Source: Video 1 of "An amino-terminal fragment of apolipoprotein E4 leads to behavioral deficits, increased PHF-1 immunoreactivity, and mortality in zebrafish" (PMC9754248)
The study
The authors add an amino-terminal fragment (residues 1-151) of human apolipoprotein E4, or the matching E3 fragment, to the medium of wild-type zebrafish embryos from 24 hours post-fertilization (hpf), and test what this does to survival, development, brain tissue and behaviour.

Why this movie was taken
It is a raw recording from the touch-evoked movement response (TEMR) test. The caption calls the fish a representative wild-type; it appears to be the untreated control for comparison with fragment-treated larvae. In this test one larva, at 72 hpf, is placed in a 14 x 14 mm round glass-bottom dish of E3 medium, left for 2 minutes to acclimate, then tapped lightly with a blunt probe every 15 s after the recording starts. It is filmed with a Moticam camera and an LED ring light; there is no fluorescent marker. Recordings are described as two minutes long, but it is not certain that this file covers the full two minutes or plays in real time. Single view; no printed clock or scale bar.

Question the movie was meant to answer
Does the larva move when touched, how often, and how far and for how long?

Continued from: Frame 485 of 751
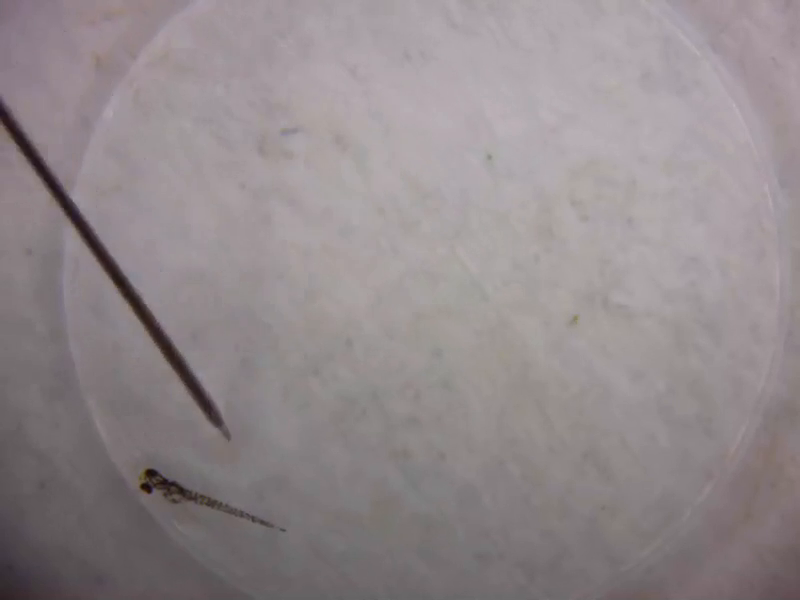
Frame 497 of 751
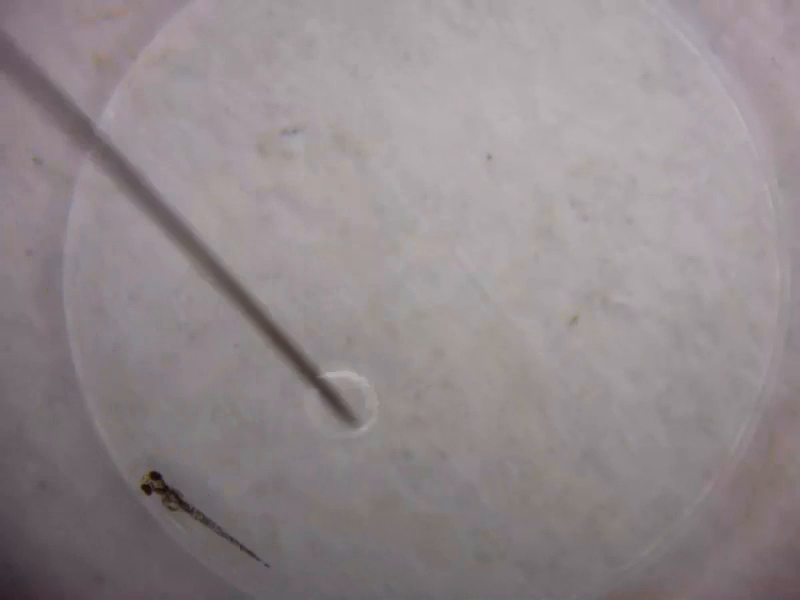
The larva does not escape from this stimulus, the first clear overlap with its body in view that has brought no immediate swim. The probe tip reaches the rear trunk and tail by frame 493, not the mid-trunk as I predicted. The body then pivots about 15-20 degrees around the nearly fixed head, carrying the tail tip about 0.8 mm. It stays straight, moves while the probe advances and stops when the probe lifts away at frame 497, so a passive push explains this better than active bending. The ring at the tip is probably a meniscus, supporting entry into the water.

Rohon-Beard endings were probably deformed, but their input did not produce visible swimming. A slow push may be a weaker stimulus than a sharp tap. Habituation, fatigue or the wall ahead could also contribute, and a brief twitch could fall between frames. Escape normally begins within milliseconds, so this is probably a missed response, though a delayed swim remains possible.

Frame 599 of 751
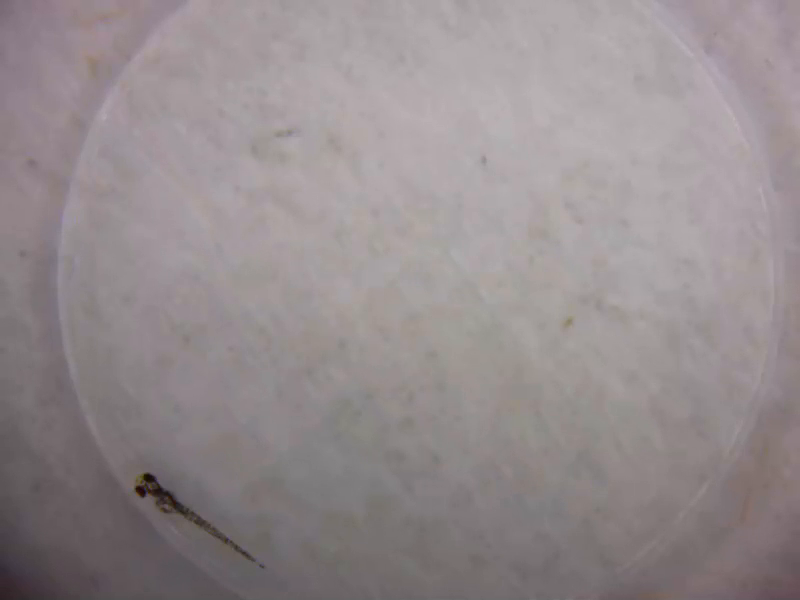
The larva stays at rest for the whole interval, so no delayed swim followed the push and the missed response at frame 497 now looks firm, although a twitch lasting less than the gap between frames remains possible. The probe is gone by frame 514, and its withdrawal evokes no movement either. Head, trunk and tail tip shift only as far as the dish does. The body keeps the angle at which the probe left it, which fits passive displacement without any later corrective turn, and the spinal swim network shows no spontaneous bout.

This quiet does not separate a weak stimulus from habituation, fatigue or obstruction by the wall. The straight posture shows no sign of injury, but cannot exclude it. If the stimuli were about 15 s apart, this pause is probably of similar length, and in other work rest allows short-term habituation to recover at least partly. A response to the next sharp tap would argue against lasting sensory or motor failure.

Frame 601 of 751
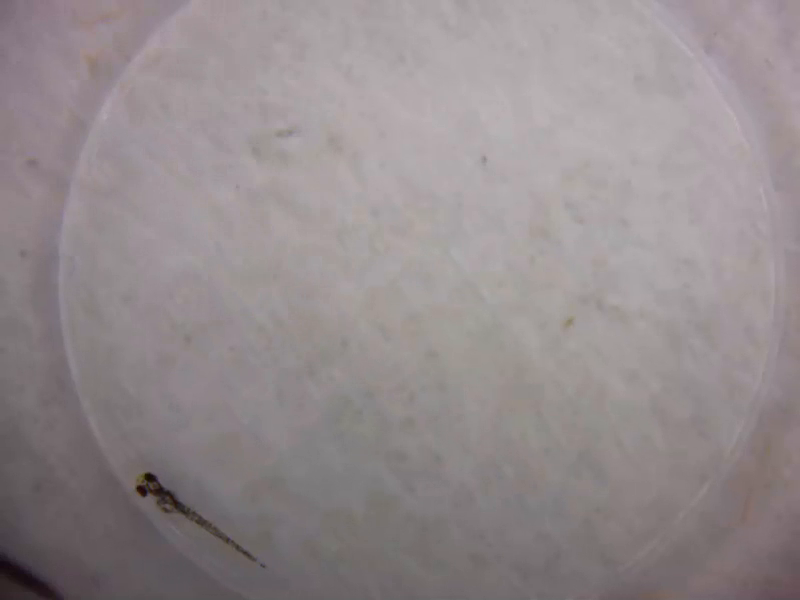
The larva stays at rest and its escape circuit is still below threshold as what is probably the probe returns for the next trial. The head, straight trunk and tail tip keep their place and angle relative to the well, and their very slight shift matches that of the dish wall. A dark, blurred edge has just appeared outside the well, about 2.6 mm from the head in overhead view. Its blur suggests that it is still above the water, so neither skin touch endings nor lateral-line hair cells have probably been stimulated yet.

This stillness is therefore a pre-stimulus baseline, not a second missed response, and two frames say nothing about recovery from the earlier one. The object is on the head's side of the fish. If it continues that way, a tap could recruit trigeminal neurons in the head skin rather than the Rohon-Beard neurons probably engaged by tail contact, but its path is not yet clear.

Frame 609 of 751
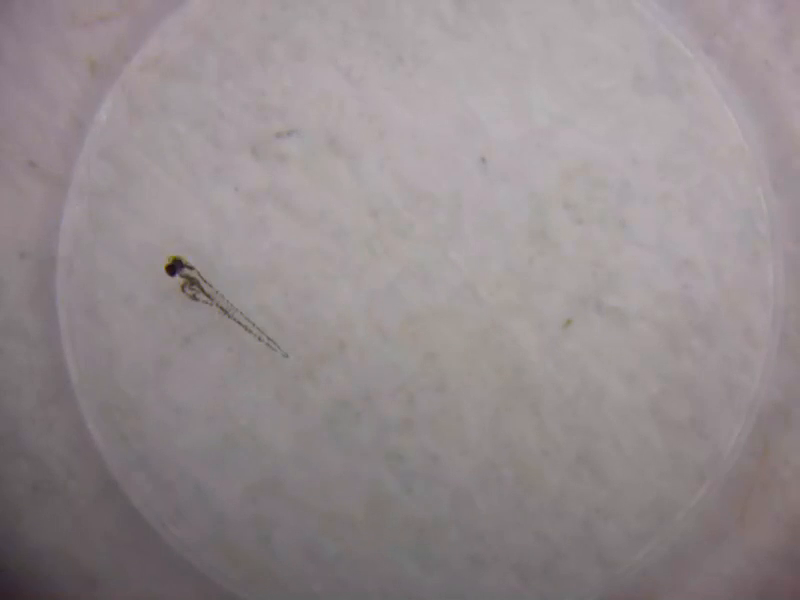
The larva leaves the wall between frames 604 and 608, probably in a shorter escape swim. Its head ends up about 4.3 mm away, roughly 1.5 body lengths. It was still at frame 604, while more of the probe's shaft came into view, and the probe is gone by frame 608. A brief tap probably fell between, but contact is unseen. The shaft's tip stayed hidden, so my suggestion of a head tap is unsupported.

The heading changes by only about 5 degrees, yet the net displacement lies about 60 degrees off the body axis. Swimming would need a curved path with opposing turns, so being carried by the probe or its flow is a real alternative. If it swam, lasting sensory or motor failure after the missed response is unlikely.

By frame 608 it is straight and still. Its eyes nearly overlap and the yolk shows on one side, so it has rolled, as larvae without an inflated swim bladder often do when swimming stops.

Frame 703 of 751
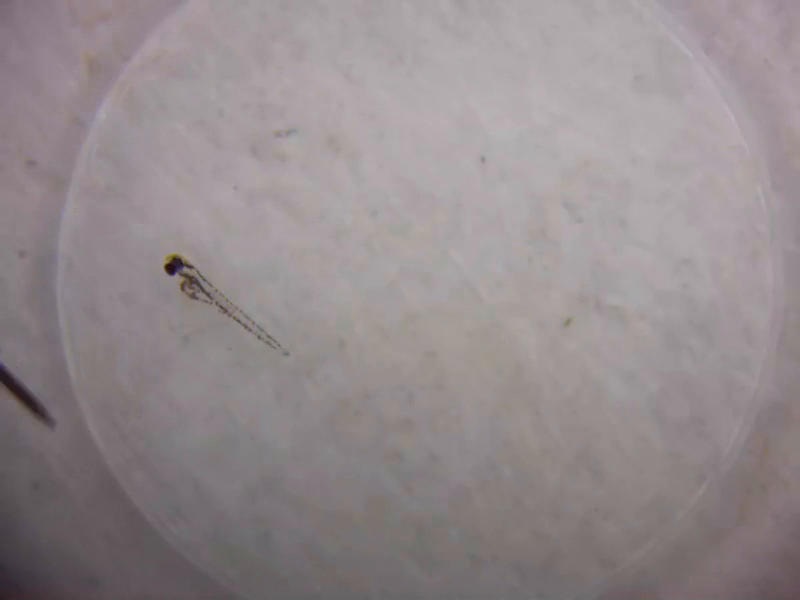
The larva rests throughout this interval, so its spinal swim network has stopped cleanly after the last movement and starts no visible spontaneous bout. Head, yolk and tail tip keep their place relative to the well, and the tiny shifts match those of the dish. The head lies about 2 mm from the wall, so wall contact is not needed to keep the fish quiet here.

The body also stays rolled, with the eyes nearly overlapping and the yolk to one side, and no righting turn follows. The larva is probably lying on the bottom: in other work, larvae without an inflated swim bladder sink when they stop swimming, and hold posture better while swimming. The roll alone is therefore no sign of vestibular damage.

By frame 703 the probe returns outside the well, nearly 4 mm from the head and yolk in overhead view, without a response. Roughly 95 frames have passed since the last trial, which would fit 15 s if the file spans two minutes. This is a new pre-stimulus baseline.

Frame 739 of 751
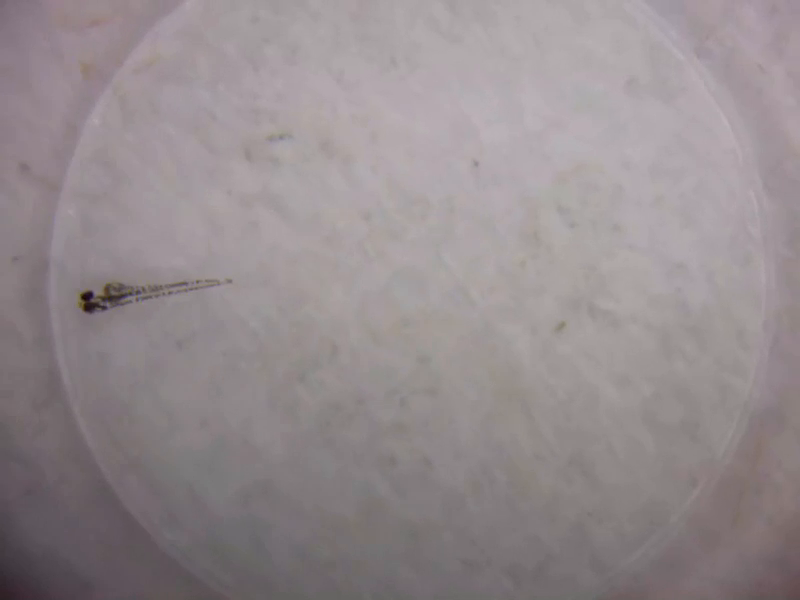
The larva probably makes a short escape swim, covering only about two-thirds of a body length. It stays still through frame 717. By frame 719 the probe is in the water about 1.3 mm from the trunk, and the fish has shifted slightly away and rotated about 10 degrees with a straight body, so flow from the probe could have pushed it. It then holds nearly still through frame 723. Between frames 723 and 725 the probe sweeps across the place where the trunk lay, and the head moves about 2 mm forward and the body turns further. Because the head moves against the probe's travel, active swimming explains this better than dragging, although a push on the tail may have helped turn the body. Contact is unseen; Rohon-Beard or lateral-line input could be the trigger.

At frames 725-727 both eyes lie evenly about the midline, so the fish has righted itself, which argues against a fixed balance defect. In other work, larvae can recover from a roll by swimming (PMC10006170). At frame 729 the returning probe tip lies beside or against the trunk, and the fish has been displaced about half a millimetre sideways and rolled, with the yolk now on the opposite side. The probe or its flow may therefore have rolled it, and the end of swimming need not be the cause. This second, more direct approach evokes no further swim. The larva then rests rolled near the wall.

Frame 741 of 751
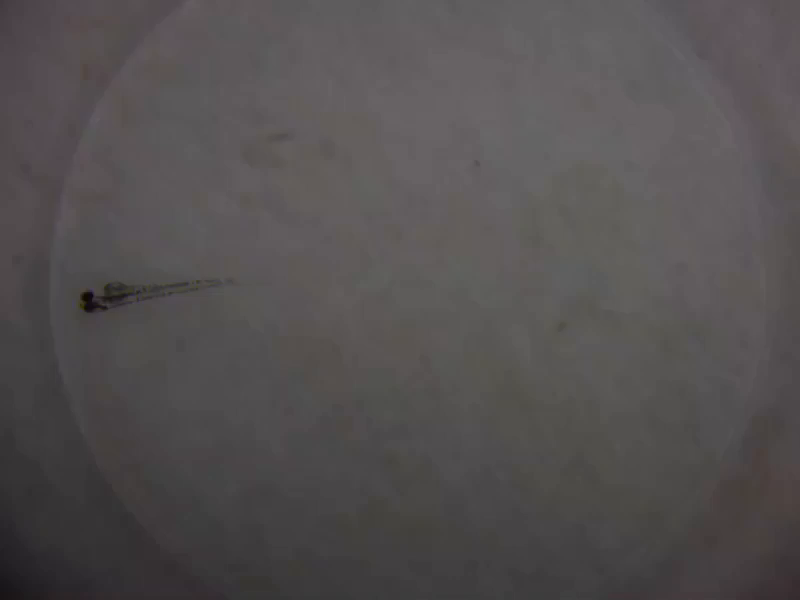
The larva stays at rest, rolled on its side, as the picture darkens sharply across the whole field. Eyes, yolk and tail tip keep their place relative to the well, and the trunk stays straight, so the spinal swim network shows no new output. The fainter tail pigment comes from the dimming, not from a change in the melanophores.

The darkening comes ten frames before the end, so it is probably a fade-out added in editing, or the camera or lamp being shut down. If the lamp really dimmed, the retina received a sudden loss of light. In other work, such dark flashes make older larvae turn, but only after a delay of hundreds of milliseconds, and visual startle is just emerging at this age. The stillness over two frames is therefore no test of vision. It also adds nothing to the touch score, because no probe is present.

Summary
Touch-evoked escape in this roughly three-day-old zebrafish larva probably starts in Rohon-Beard neurons of the trunk and tail skin. From other work, these excite spinal and hindbrain neurons, which drive a fast bend and then alternating trunk contractions. The movie shows mainly the resulting displacements, with a few glimpses of the motor pattern: a compact blur at frame 103, a sinuous streak at 269, and bent tails at 271 and 399. No clock is printed, so times are frame numbers.

The larva rested until the probe reached it, then crossed the well between frames 101 and 107. It left the field after the second approach (151-157), swam and reversed heading at 219-225 from an uncertain trigger, and swam about 11 mm at 267-271. A half-body-length move at 379-381 coincided with a jolt of the dish and a lighting change, so it was probably a disturbance. The tail stimulus at 395 was followed by a 7.7 mm swim by 399. The next stimulus (493-497) only pivoted the body passively. Two smaller displacements followed, at 605-607 and 717-725, and the probe then nudged and rolled the fish at 729 without a swim. Between movements the larva lay still.

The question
The movie answers this partly. The larva moves when stimulated: the probe visits eight times, and seven visits go with displacement. Four are probable escapes (101-107, 151-157, 267-271, 395-401); the last is best supported, because the probe overlapped the tail just beforehand. Three are less certain: at 219-225 the probe was seen only after movement began, and at 605-607 and 717-725 the probe or its flow could have moved the fish. One stimulus (493-497) brought no visible swim.

The first swim covered at least 11 mm. Measured net head displacements for later ones were about 11, 7.7, 4.3 and 2 mm; the second escape was unmeasurable. These are minimum path lengths. The clearly seen swims ended within about 4-6 frames, and the 605-607 move within two. If the file spans the full two minutes, each lasted a second or less, but the frame rate is uncertain.

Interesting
1. *Approach alone rarely triggers escape.* The larva stayed still with the probe 0.5-2 mm away in overhead view (frames 91, 393, 475, 485). Contact, or flow very near the skin, may be needed. I am moderately sure, as probe depth is unknown. High-speed side and top views, with lateral-line hair cells ablated, would separate touch from flow.

2. *Responses may weaken with repetition.* The later displacements shrink, with one miss between the 7.7 and 4.3 mm moves. Touch-evoked escape can habituate quickly at 3-4 days (PMC6449028), but here the early stimuli came closest together and the weakest responses followed longer gaps, which does not favour simple habituation. Fatigue, walls or uneven stimuli could also explain it. My confidence is low, with one fish and an uncontrolled probe. Calibrated taps at different intervals, followed by a novel stimulus, would distinguish these.

3. *Posture changes with activity.* The larva lay rolled after 607 and was upright at 725-727, just after swimming. It rolled to the other side by 729, as the probe came against its trunk. Swimming may help it right itself before the swim bladder inflates, but the second roll may have been a push. I am sure of the changes, less of the cause. Filming undisturbed posture before and after inflation, and in larvae with impaired vestibular function, would test this.

